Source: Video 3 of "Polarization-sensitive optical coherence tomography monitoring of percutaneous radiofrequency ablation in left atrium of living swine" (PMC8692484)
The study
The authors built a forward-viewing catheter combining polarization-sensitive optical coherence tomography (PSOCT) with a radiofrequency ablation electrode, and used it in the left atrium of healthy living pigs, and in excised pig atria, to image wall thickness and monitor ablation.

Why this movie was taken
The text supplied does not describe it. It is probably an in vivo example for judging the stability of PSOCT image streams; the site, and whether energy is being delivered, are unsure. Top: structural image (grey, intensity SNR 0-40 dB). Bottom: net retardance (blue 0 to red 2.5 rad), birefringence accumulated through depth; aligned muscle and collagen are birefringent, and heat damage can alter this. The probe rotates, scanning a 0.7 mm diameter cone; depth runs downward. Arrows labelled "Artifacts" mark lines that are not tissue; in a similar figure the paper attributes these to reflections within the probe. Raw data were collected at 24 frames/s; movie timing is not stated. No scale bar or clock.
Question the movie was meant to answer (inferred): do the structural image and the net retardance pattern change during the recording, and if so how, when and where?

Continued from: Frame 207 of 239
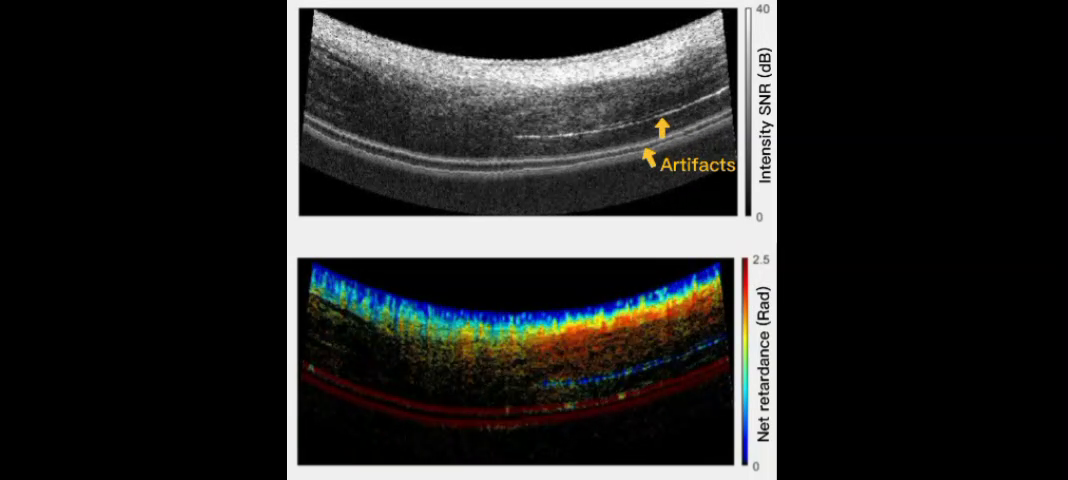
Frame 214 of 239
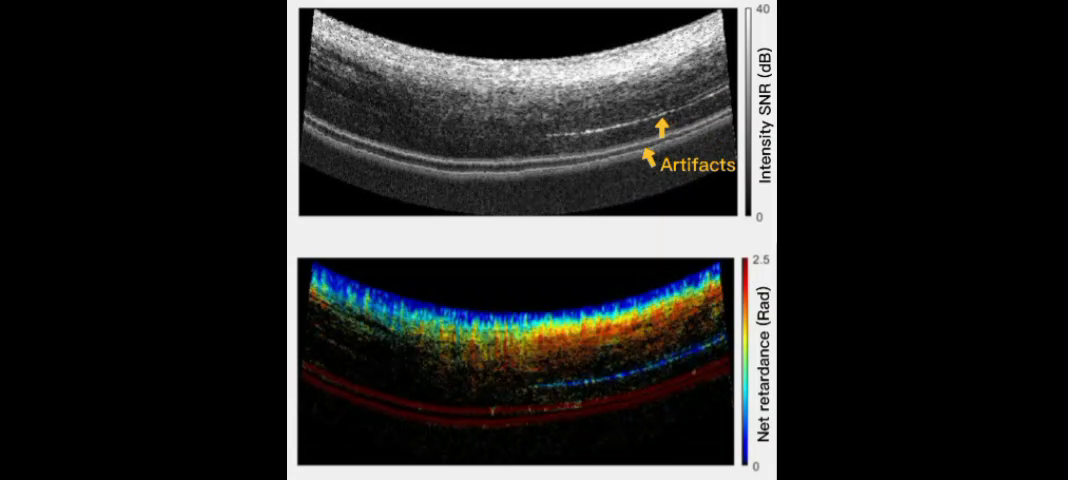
The wall recovers from the beat near frame 207. On the strongly retarding side, deep backscatter rises by nearly a fifth, mostly in the last few frames, and the deep retardance signal nearer mid-arc strengthens as well. Net retardance still reaches about 2 rad at a similar shallow depth, so light is returning from existing, ordered muscle. The outermost part looks patchier in the last frame than in the first, but those frames come from sweeps of opposite direction; between sweeps of the same direction it barely changes.

On the weaker side, the bright surface layer withdraws slightly and the fine bands below it, parallel to the endocardium, become easier to trace. This matches earlier recoveries and supports muscle sheets separated by connective tissue, brought into better view as contact or beam angle changes after the beat. Shallow retardance at that edge stays steady. A change in fibre order would not come and go within a third of a second. Contact remains unbroken.

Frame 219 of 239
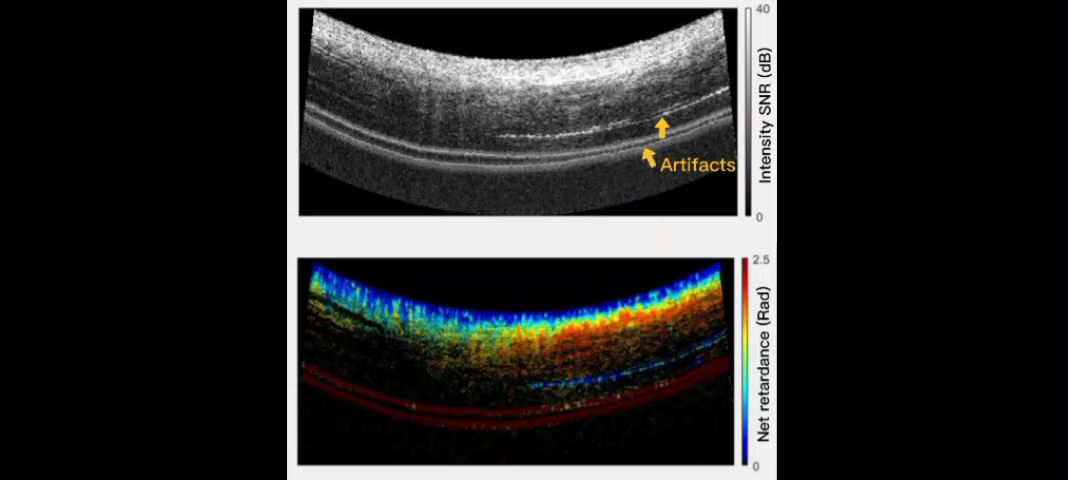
The wall keeps its aligned fibres, and a sudden change in both images comes from displaced sweeps rather than tissue. For one frame (215), shallow retardance at the weaker edge jumps from about 0.7 to nearly 1 rad and falls back. The probe reflection is displaced outward in the same frame, so neighbouring tissue was probably drawn into that position. The matching disturbance reaches the structural image three frames later, at 218-219, and much of the sharp brightening near the weaker edge then belongs to it.

A thin interface with a weakly scattering gap remains in the retardance image after the displacement, so layered muscle and connective tissue are still likely there. The gap looks empty probably because too little light returns to measure.

On the strongly retarding side, net retardance still climbs to about 2 rad at shallow depth. The deep signal nearer mid-arc strengthens at about frame 216 and drops in the last frame, when the next beat is due. The outer scattering layer is unchanged once sweeps of the same direction are compared.

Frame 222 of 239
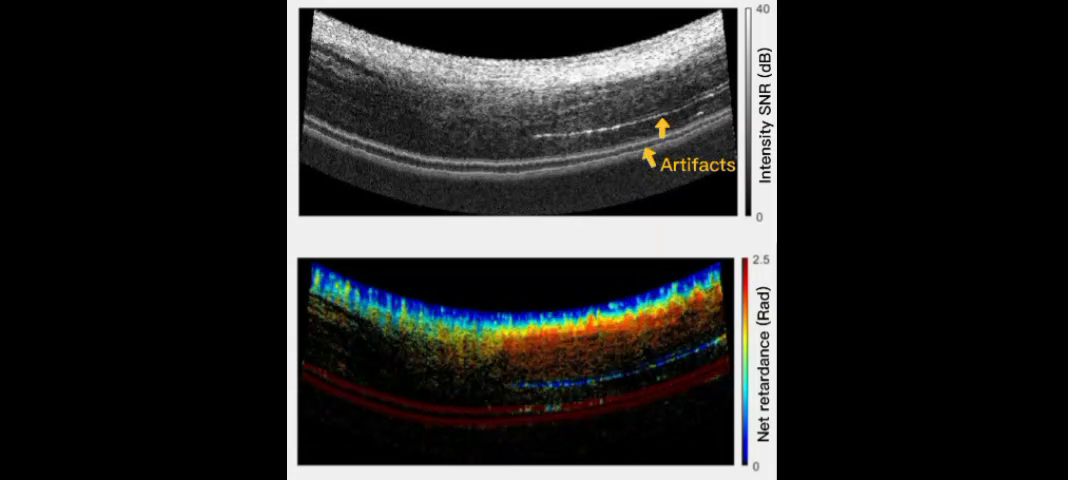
The wall is entering another beat, with its fibre order unchanged. Deep backscatter nearer mid-arc on the strongly retarding side is falling, as it has before each earlier dip. The outer part seems to scatter from a thicker layer in the last frame, but most of that contrast separates sweeps of opposite direction; between sweeps of the same direction the gain is small. Net retardance still reaches about 2 rad at a similar shallow depth, so neither the fall nor the apparent gain suggests denaturation.

The mid-arc transition moves toward the weaker side, but sweep position is unsettled again in the retardance image, so this cannot be read as tissue movement.

On the weaker side, the sharp interface dims once the displaced structural sweeps have passed, and a broader dark gap with layers below it remains. Such a gap could be connective tissue or a cleft between muscle sheets that scatters little. It is less distinct in the retardance image, where weak signal is hard to measure. Contact remains unbroken.

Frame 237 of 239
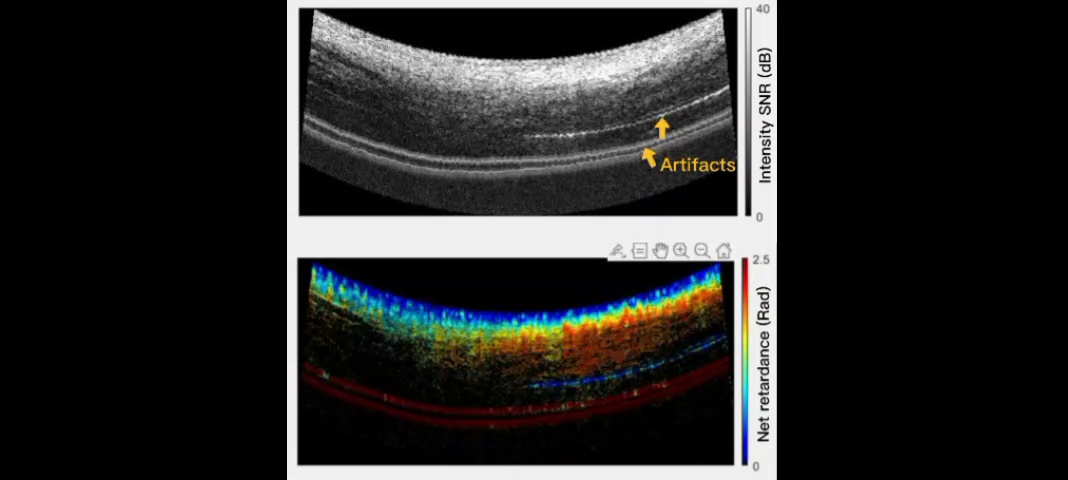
The wall passes through one more cycle, lasting about 0.6 s, with its aligned fibres apparently intact. Deep backscatter nearer mid-arc on the strongly retarding side reaches its low point near frame 223, recovers to a plateau by about 230, and starts to fall at the end. In the retardance image the deep signal fills by about frame 228 and thins by 236, three frames earlier in the cycle. Net retardance climbs to about 2 rad just beneath the endocardium throughout, so light return varies with the beat while shallow birefringence persists.

The mid-arc transition alternates with the probe reflection as before. In the last frame it becomes an abrupt step farther outward, with fuller signal beneath the inner part. Successive sweeps are again mismatched here, so a join between displaced parts of the scan, speckle or a different tissue plane could each contribute; one frame cannot show a real fibre boundary.

On the weaker side, the dark gap softens in structure, while a thin interface and gap persist in retardance, compatible with layered muscle and connective tissue.

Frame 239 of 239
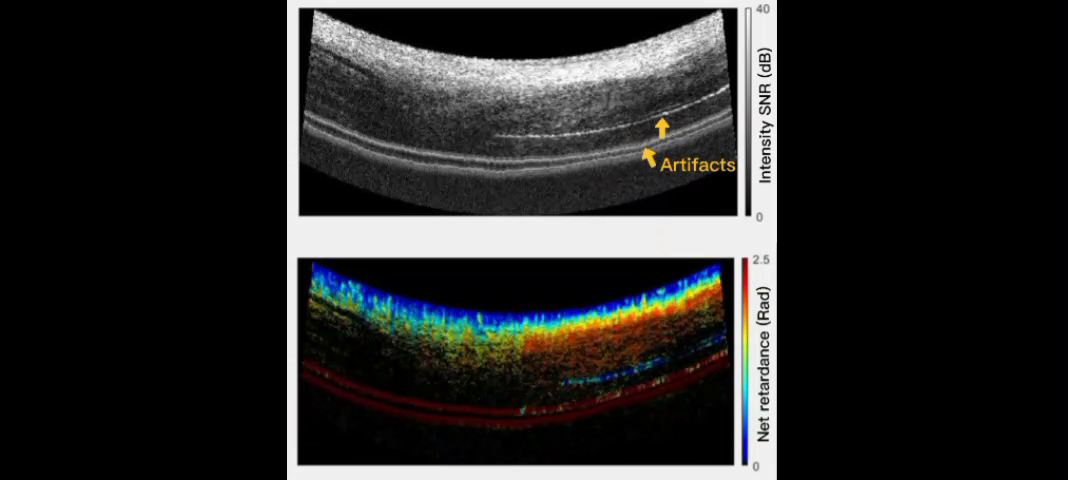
The wall ends the recording as another beat is due, with its aligned fibres apparently intact. Net retardance still climbs to about 2 rad just beneath the endocardium on the strongly retarding side. In the last frames deep backscatter nearer mid-arc falls by about a tenth, 16 frames after the previous low point, so the rhythm continues to the end. The retardance climb looks smoother in the last frame, but its outer deep signal is no fuller than two frames before, when the sweep ran in the same direction.

The abrupt mid-arc step moves inward across all three frames, while the probe reflection in the last frame starts farther outward. Tissue moving as a whole would not separate them this way. The step also runs straight through depth above a disturbance in the probe's own deep reflection. A join in the scan is therefore likelier than a fibre boundary, although the gentler difference between sides may still be anatomical.

On the weaker side, fine streaks give way to a clearer dark gap in structure, compatible with layered muscle and connective tissue. Nothing here suggests heat denaturation.

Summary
The tissue is probably living pig left atrial wall: collagen-rich endocardium over cardiomyocyte bundles. Net retardance accumulates with depth through aligned myofibrils and collagen. The recording lasts about 10 s at 24 frames/s, a rate supported by the clock in a companion recording. Contact appears unbroken throughout. On one side of the arc net retardance climbs to about 2 rad just beneath the surface; on the other it rises more slowly. Light from deeper muscle fluctuates about every 16 frames (0.67 s, 90 per minute), probably with the heartbeat. Dips occur near frames 14, 31, 47, 63, 79, 95 and 111, less regularly at mid-recording, then near 175, 191, 207 and 223. At many beats the outer part of the strongly retarding side loses deep signal while the interface at the opposite edge brightens and reaches deeper, clearest near frames 112-176. Both recover within a fraction of a second. The beat pattern also changes slowly, perhaps with breathing, but the recording is too short to tell. Faster changes belong to the scan: sweeps alternate in alignment every frame, and some are displaced near frames 215-225 and 235-239. The retardance image runs three frames ahead of the structural one.

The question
Both images change, chiefly in a reversible rhythm. Deep signal on the strongly retarding side, the interface and layers at the opposite edge and, in frames 49-73, a small low-retardance pocket come and go with it. The plateau near 2 rad is steady, about 1.95 rad in the first quarter and 1.94 in the last. Averaged over beats, retardance at shallower depth ends 3% lower on the strong side (1.30 to 1.26 rad) and 5% lower on the weak side (0.77 to 0.73). This decline is interrupted by recovery and could come from a slow shift of tissue under the probe. It is unlike a companion recording in which plotted birefringence falls by roughly a quarter within about 4 s and stays low. The mid-arc transition mostly follows alternating or displaced sweeps. There is no sign of heat denaturation, but the movie cannot show whether energy was delivered, whether earlier heating occurred, or what happened below the imaged depth.

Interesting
First, the deep signal keeps a heart-like rhythm although the surface stays against the probe. The rate lies close to the median of 87 per minute in anaesthetised pigs (PMC13196969). I am fairly sure of the rhythm, moderately sure that it is cardiac, and unsure whether tilt, compression or sliding causes it. Synchronised ECG, respiration and contact-force recordings, with pacing, would test this. Birefringence measured at one phase of the beat might track ablation more steadily.

Second, layers and a dark gap appear beneath the surface on the weaker side (frames 112-176, 219-239). They may be muscle sheets separated by connective tissue. I am fairly sure of the layering, because both images show it at the matching three-frame delay and it returns on schedule, but unsure of its identity. Registered histology or second-harmonic imaging could test it.

Third, the two sides differ in how fast retardance accumulates. Fibre alignment, tilt or endocardial thickness could differ across less than a millimetre. I am moderately sure of the gradual difference, but not of the sharp step. Rotating the catheter and mapping the optic axis would separate tissue from probe.

